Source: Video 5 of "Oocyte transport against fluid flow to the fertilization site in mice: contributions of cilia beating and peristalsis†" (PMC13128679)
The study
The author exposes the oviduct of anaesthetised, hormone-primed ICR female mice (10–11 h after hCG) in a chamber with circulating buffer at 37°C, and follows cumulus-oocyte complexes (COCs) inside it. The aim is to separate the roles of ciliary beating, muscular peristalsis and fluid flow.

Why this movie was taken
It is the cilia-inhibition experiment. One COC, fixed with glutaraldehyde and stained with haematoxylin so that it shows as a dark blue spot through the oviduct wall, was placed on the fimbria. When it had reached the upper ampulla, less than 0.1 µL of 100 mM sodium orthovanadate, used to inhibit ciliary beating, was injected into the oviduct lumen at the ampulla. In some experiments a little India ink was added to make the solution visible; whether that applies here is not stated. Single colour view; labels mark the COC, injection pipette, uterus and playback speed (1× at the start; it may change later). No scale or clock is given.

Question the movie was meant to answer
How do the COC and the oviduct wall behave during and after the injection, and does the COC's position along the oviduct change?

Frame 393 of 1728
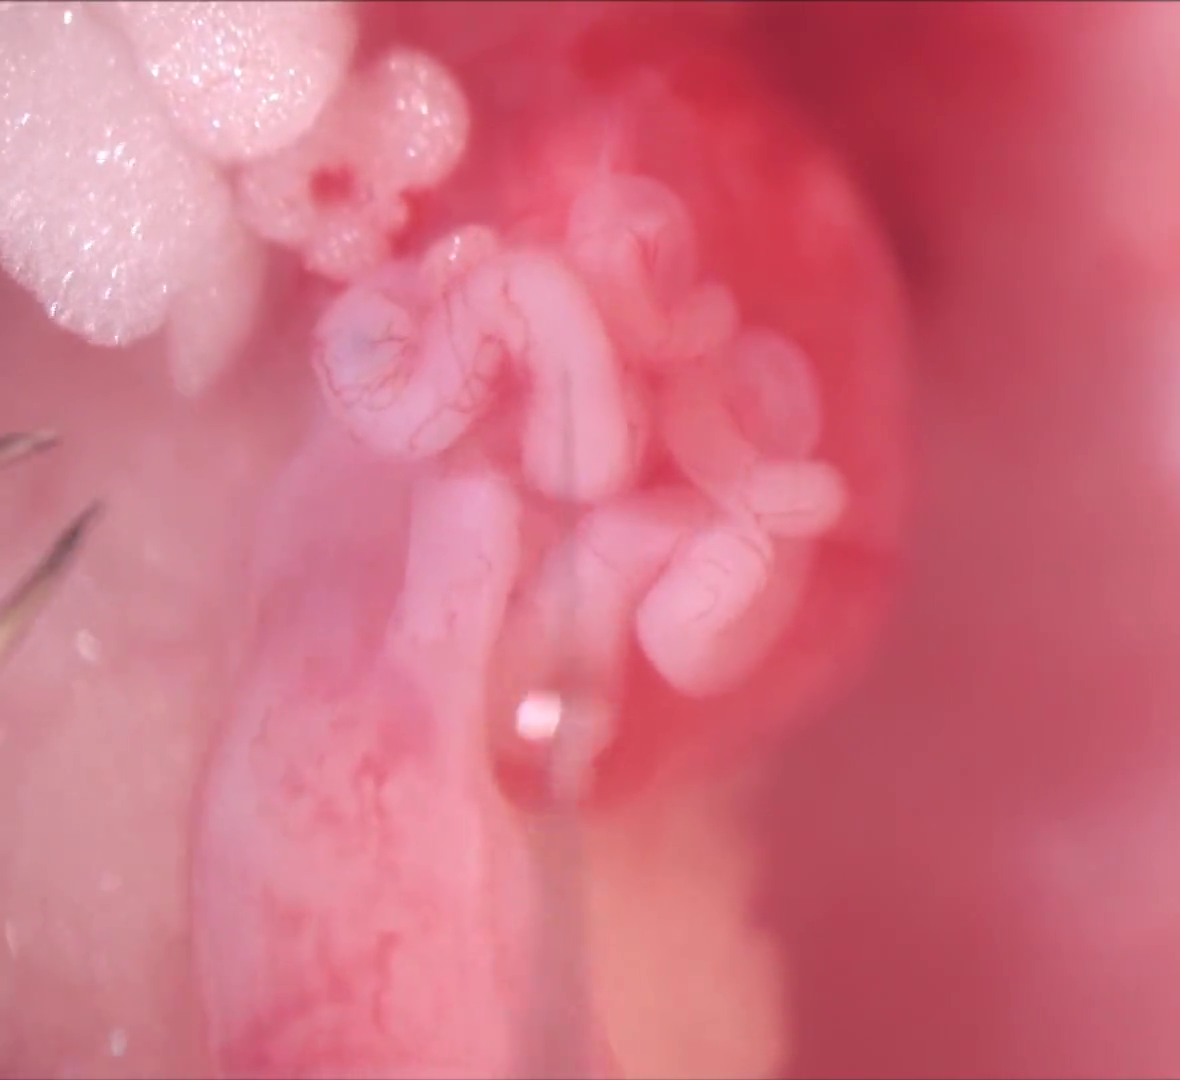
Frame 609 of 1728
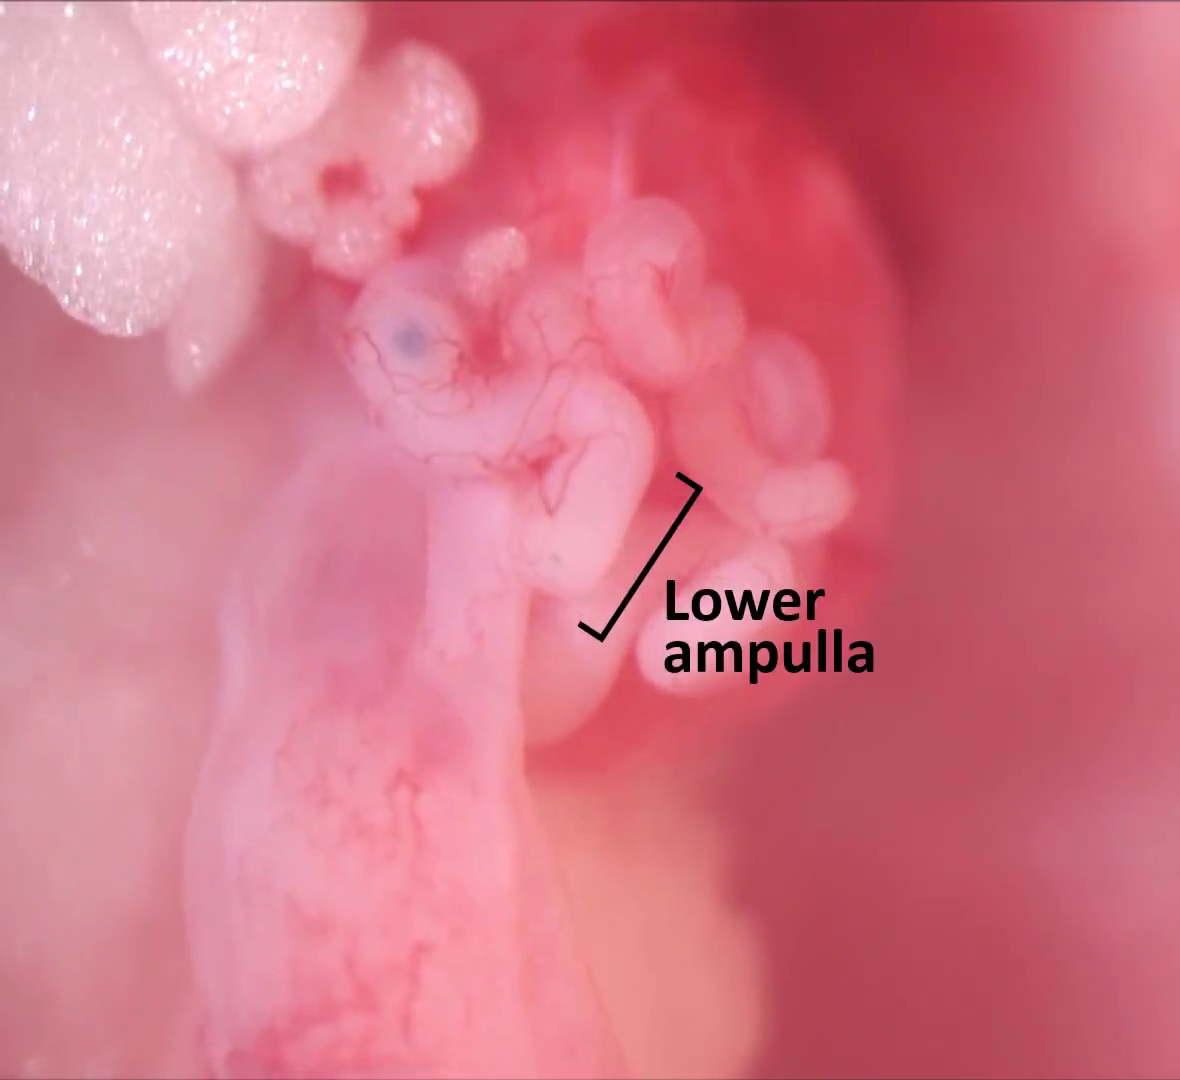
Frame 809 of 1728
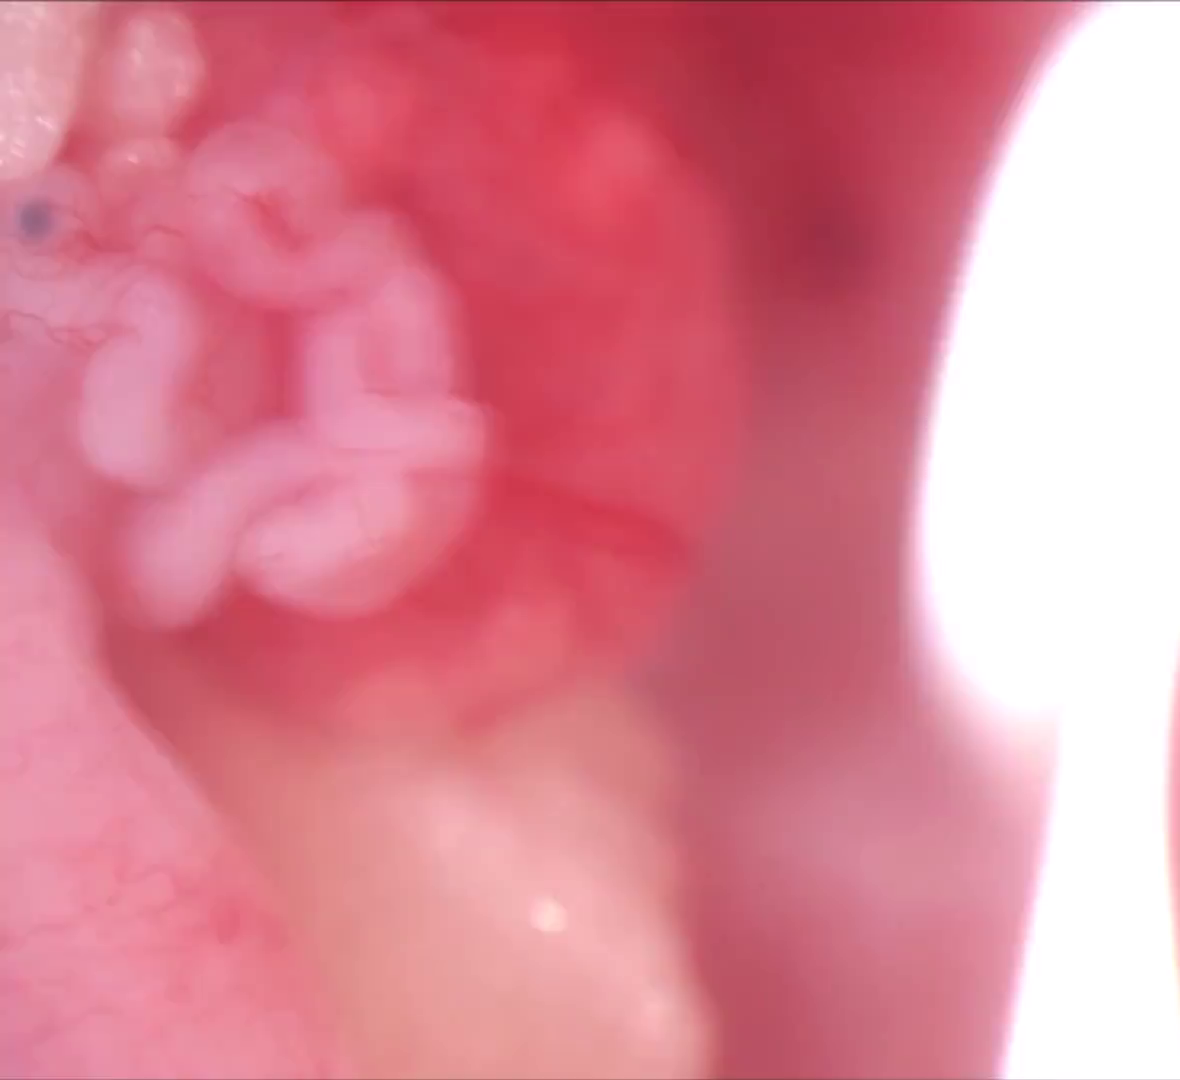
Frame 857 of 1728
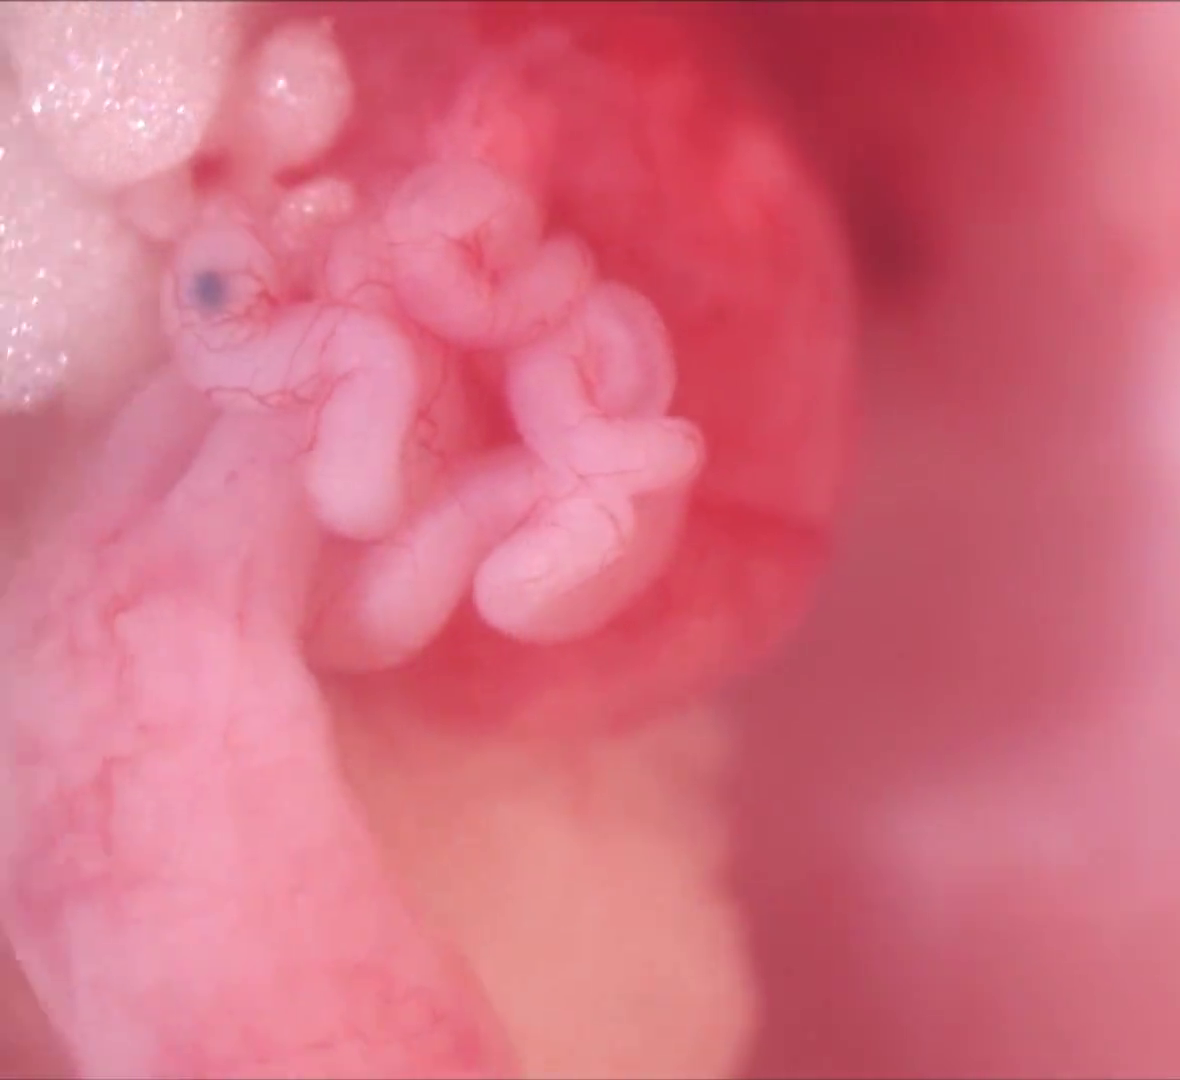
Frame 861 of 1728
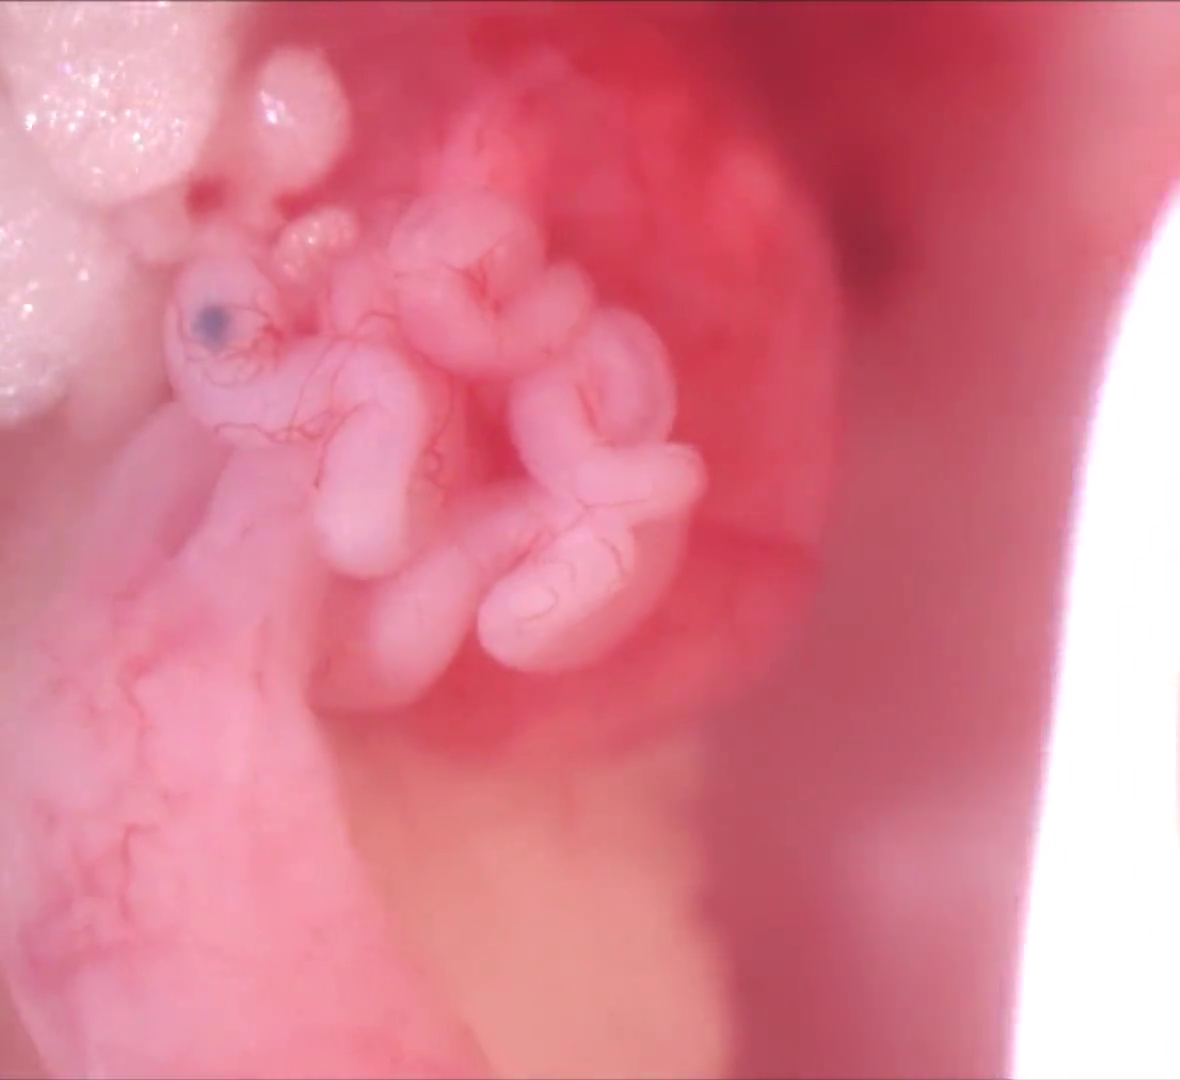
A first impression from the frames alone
After vanadate the COC's loop looks narrower and rounder while the COC darkens and sharpens, so the wall may close down on the cargo. Seen: at frames 345-444 the COC is a faint blue shadow in a broad loop. From about 493 to 739 it becomes a dark, compact spot in a loop that looks tighter, and it stays that way to the end. The notes put this down to depth or focus. Established: orthovanadate inhibits tyrosine phosphatases and ion pumps as well as dynein, and it can contract smooth muscle. Inference: tonic shortening of circular muscle, or emptying of the loop's lumen, would press the COC against the wall and hold it. Retention would then come partly from muscle grip, which competes with loss of ciliary drive as the explanation. Removal of the pipette, roll of the loop and refocusing are real alternatives, since the loop's pose also changes.

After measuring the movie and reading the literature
Egg cluster darkens while rounding the tube's bend
In the one drug movie available, the stained egg cluster does grow darker through the tube wall, but it had begun to show, and was moderately dark when tilted into view, before any drug entered, so a change in viewing depth explains it better than muscle clamping down, although depth itself was not measured.

No vehicle injection, depth-resolved imaging or relaxant control exists in these files, so the cause of the change cannot be tested; what follows rests on one COC in one movie.

The stained COC does become easier to see. Its optical density rises from 0.01 at frame 346 and 0.1 near 421-475 to 0.4 by 949, then stays level. This is not refocusing here: vessel sharpness beside it is flat and unrelated to the darkening. The spot becomes only slightly more compact.

A lasting narrowing of the loop is not confirmed. At 346-448 the bulb and next arm overlap and make one broad outline; later the loop unrolls and the bulb is seen alone. In that pose the bulb is about 100-125 px wide, with at most a passing fall near 691-949. The next arm may be 10-15% thinner at 571-592, just after tinted fluid leaves it, but later values scatter from 59 to 88 px. I have no matched bulb width from before injection.

Several facts weigh against muscle grip. The darkening begins before tinted fluid is visible. In 3 of 3 frames read while forceps tilt the loop before injection, the COC is moderately dark, 0.22-0.29, although below the final value. COC visibility varies in all 4 control movies opened, clearly in 3, and a COC in nicardipine-blocked movie 4 reaches 0.52. The COC also shifts some 25-30 px against wall vessels, in line with the small early advance in the paper's trace.

My reading is that the COC comes nearer the visible wall as it rounds the bend or as the bulb rolls, helped by clearing fluid. Depth is inferred. Against it, the early part of the rise (463-560) has no landmark shift, the shift goes on slightly after density is flat, the landmark links were weak, and travel was not separated from roll.

Fig 3C shows pale-then-dark images without comment. The paper reports unchanged contraction frequency after vanadate but, in what I read, no tone, lumen width or vehicle control. Vanadate contracts isolated rat aorta, so a tone effect is possible; this movie is not evidence for it. The finding is rated low: most likely viewing geometry.

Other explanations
1. Emptying of injected fluid and ink brings folds and COC nearer the wall and clears a grey veil. About 22%, likely a contributor. For: ink-tinted arm at 448-541, cleared by 571, arm thinner just after; the paper says the solution was expelled by peristalsis; density dips as ink arrives (448). Against: density goes on from 0.21 to about 0.40 after the ink has gone, and the COC was faint at 346-421 before ink. 
2. Vanadate-induced tonic closure on the COC (the reader's reading). About 8%. For: orthovanadate contracts isolated rat aorta; arm thinner at 571-592; bulb up to about 10% narrower at 691-949 than at 475-640. Against: neither narrowing lasts; darkening starts before the solution is seen; COCs reach similar density with muscle blocked (movie 4); contraction frequency is reported unchanged, though that does not exclude a rise in tone. 
3. Ink sticking to the COC. About 6%. Against: moderately dark before any ink; green/red density ratio 0.67-0.94 overlaps ink-free movie 1 (0.73-1.03). Not excluded for the last part of the rise. 
4. Focus. About 4%; flat sharpness argues against it here.

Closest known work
PMC13128679 (source; opened in part) is the nearest: same movie, arrest with peristalsis preserved; no measure of lumen width, tone or COC contrast after vanadate. What is left as new here is only the measured darkening curve, which is descriptive. 
PMC5343929 (opened, passages): orthovanadate contracts isolated rat aorta through tyrosine phosphorylation and Rho-kinase; differs in tissue, preparation, exposure and absence of cargo. 
PMC4538602 and PMC4450483 (openings seen in search only): in vivo OCT of mouse oviduct cilia; progesterone and cumulus transport. Neither was tested for this question. 
Six searches of open PMC found no paper on vanadate and oviduct tone; this is a limited search.

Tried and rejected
First COC tracking (bluest pixel) ran onto fat and was discarded; replaced by hand seeds refined locally and template tracking. In a check, frame 1 sharpness (label arrow) and bulb widths before 475 are not usable. A check arm edges often sat at the search limit and flipped (67 or 92 px near 484). A check: movie 3 frames 265 and 1849, and sharpness of movie 3 frame 397 and movie 4 frame 1, are affected by label text; positions in control movies are approximate. Movie 7: clean frames rise only from 0.15 (141-161) to 0.24-0.26 (201-251), so the apparent emergence of the COC there is weak support; its COC never reached the 0.4 seen after vanadate. Frames 1 to about 121 of the main movie are a still. Seconds from frames would need a frame rate that the file does not state.

